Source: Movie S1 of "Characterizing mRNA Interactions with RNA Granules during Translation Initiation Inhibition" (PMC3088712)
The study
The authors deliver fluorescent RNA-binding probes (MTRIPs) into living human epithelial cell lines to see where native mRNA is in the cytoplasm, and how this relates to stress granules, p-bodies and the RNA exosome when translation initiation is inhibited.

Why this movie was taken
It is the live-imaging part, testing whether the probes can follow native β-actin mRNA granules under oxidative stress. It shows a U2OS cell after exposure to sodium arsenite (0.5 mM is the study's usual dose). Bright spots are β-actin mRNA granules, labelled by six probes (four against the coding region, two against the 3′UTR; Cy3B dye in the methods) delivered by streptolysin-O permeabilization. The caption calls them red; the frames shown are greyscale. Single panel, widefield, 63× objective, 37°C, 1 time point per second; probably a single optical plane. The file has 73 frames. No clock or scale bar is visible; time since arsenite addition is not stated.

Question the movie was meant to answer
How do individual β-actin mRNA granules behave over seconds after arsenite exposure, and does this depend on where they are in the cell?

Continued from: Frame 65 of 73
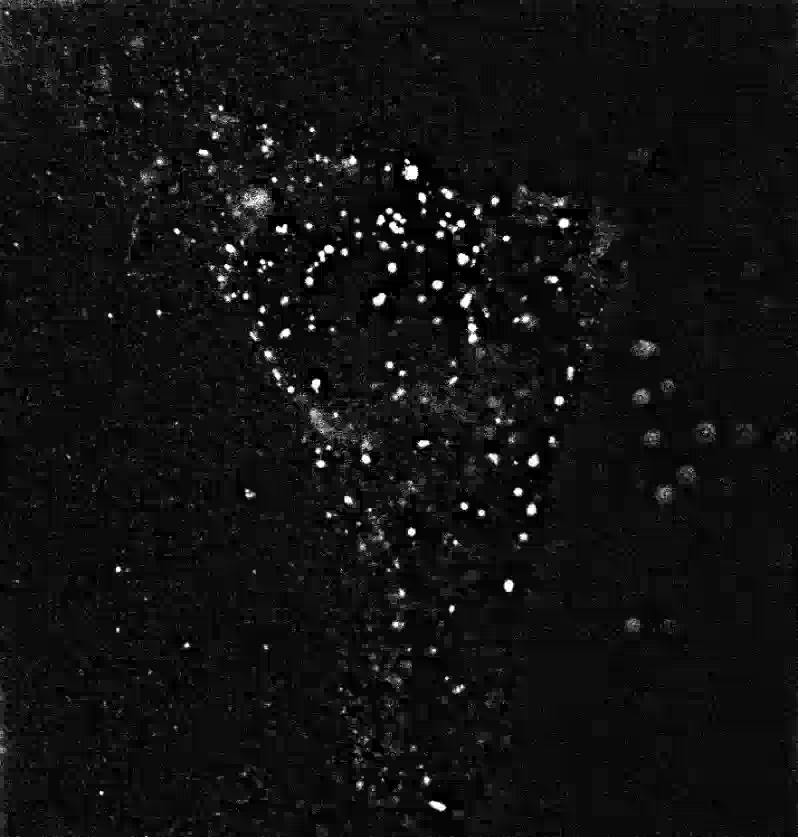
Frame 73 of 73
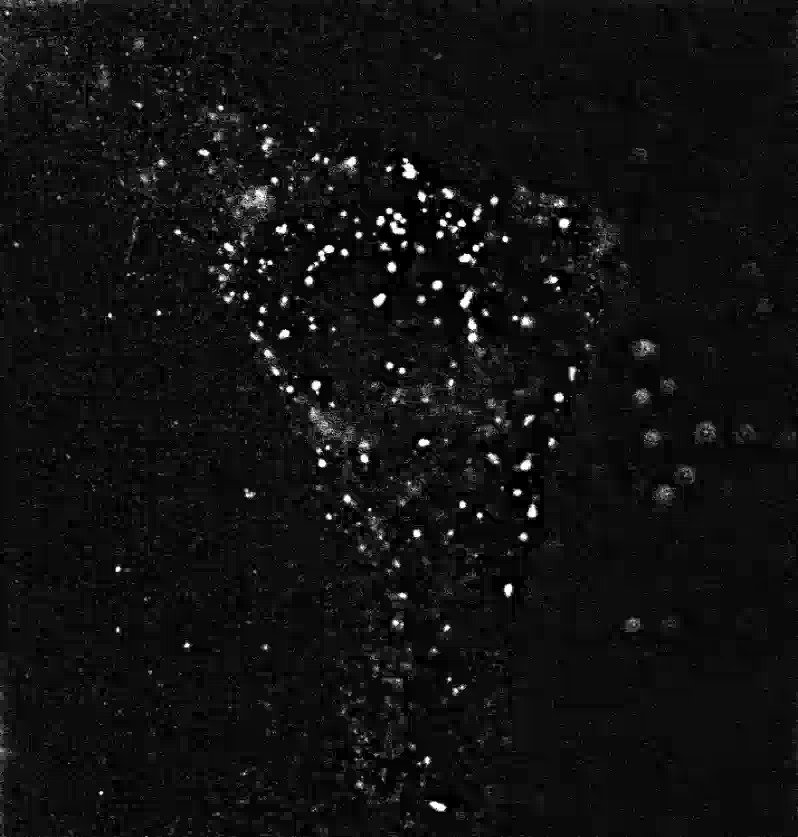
The stressed cell ends the movie with its β-actin mRNA still in many separate granules, most of them confined, but with transport running both ways in the process. The granule heading toward the cell body covers about three more of its diameters in these eight seconds. Farther up the process, another of similar size moves about three diameters toward the tip. Opposite directions within one process argue against bulk flow and fit motors moving along cytoskeletal tracks, though none is labelled.

Elsewhere, one margin-cluster granule moves inward by roughly its own radius and elongates, while neighbours below it barely shift. Between this cluster and the presumed nucleus a granule sharpens late; it may be the one that blurred earlier, which would favour movement in depth over dispersal. The large granule at the process base edges slightly toward the process.

In the crowded region the knots keep their members, the curved row beside the presumed nucleus holds its shape and the two beads stay distinct. At the far edge, a large rounded granule becomes lobed, probably because close-packed mRNA particles shift or come into better view. Under arsenite, this cell thus shows local confinement with occasional directed movement, not general immobilization; whether confined granules associate with stress granules remains unresolved without a marker.

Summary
In this arsenite-exposed U2OS cell, β-actin mRNA is packaged into particles that local surroundings hold in place and that occasionally move. From other work, arsenite stalls initiation through eIF2α phosphorylation, freeing mRNAs from ribosomes; this movie shows only where the mRNA goes. At 0 s the cell holds a hundred or more separate granules, and over 72 s they do not collapse into a few large bodies. Most crowded-region granules keep their spacing, with exceptions: one leaves a hazy patch and joins a large neighbour by about 17 s, and another splits from its partner at about 25 s and joins a different one by about 36 s. Both pairs then stay attached to the end.

Between the margin cluster and the presumed nucleus, a small granule travels about ten diameters in 13–41 s, passing a knot where its identity is less certain. A peripheral granule runs about four diameters inward in 37–51 s, then stops. In the process, granules move both toward the cell body (about 56–72 s) and toward the tip (about 64–72 s). Motor transport is probable. In other human cells, β-actin mRNA is reported to ride microtubules and probably to be anchored on actin (PMC3770708). The large granule near the process base advances unevenly toward the process, by about two and a half diameters. Focal drift from about 40 s and a shift at 46 s explain some fading.

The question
Partly answered. Over seconds, most granules are confined, some jostle or dock, and a few make directed moves. Mobility varies with place: over eight-second windows about 3% of tracked spots move by more than half a large-granule diameter in the crowded region and its adjoining margin, about 6% in the opposite periphery, 9% in the process and 20% around the margin cluster. Confinement is clearest; motor transport and confinement by the cytoskeleton are inferences. With one cell, one probable optical plane, no untreated comparison and no stress granule marker, the movie cannot show that arsenite causes this pattern or that confined granules are docked at stress granules. Elsewhere, mRNAs inside stress granules are more often stationary than those outside (PMC11347133), but stillness alone does not identify one.

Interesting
1. Granules in the process move in opposite directions (frames 56–73), and the process-base granule and the lowest margin-cluster granule go toward the process at different times (mainly frames 4–8 and later steps, versus 34–38). That speaks against one shared flow. I am fairly sure of the movements, unsure of the cause. Test by tracking with labelled actin and microtubules, with and without nocodazole or blebbistatin.

2. Contacts release within seconds in the margin cluster (frames 16–47) but last about 55 s and 36 s for the two crowded-region pairs (frames 18–73, 37–73). The crowded side may offer stickier partners or stronger tethers. Confidence is moderate, because overlap in depth could mimic docking. Test with fast three-dimensional imaging, two-colour mRNA labelling and G3BP1.

3. Beads beside the presumed nucleus shorten into a compact body and later separate, yet stay aligned (frames 1, 25, 43, 73). They may share a filament or membrane. The alignment is fairly clear, its basis a guess. Test by co-imaging microtubules, vimentin, ER and nucleus, then depolymerizing microtubules.

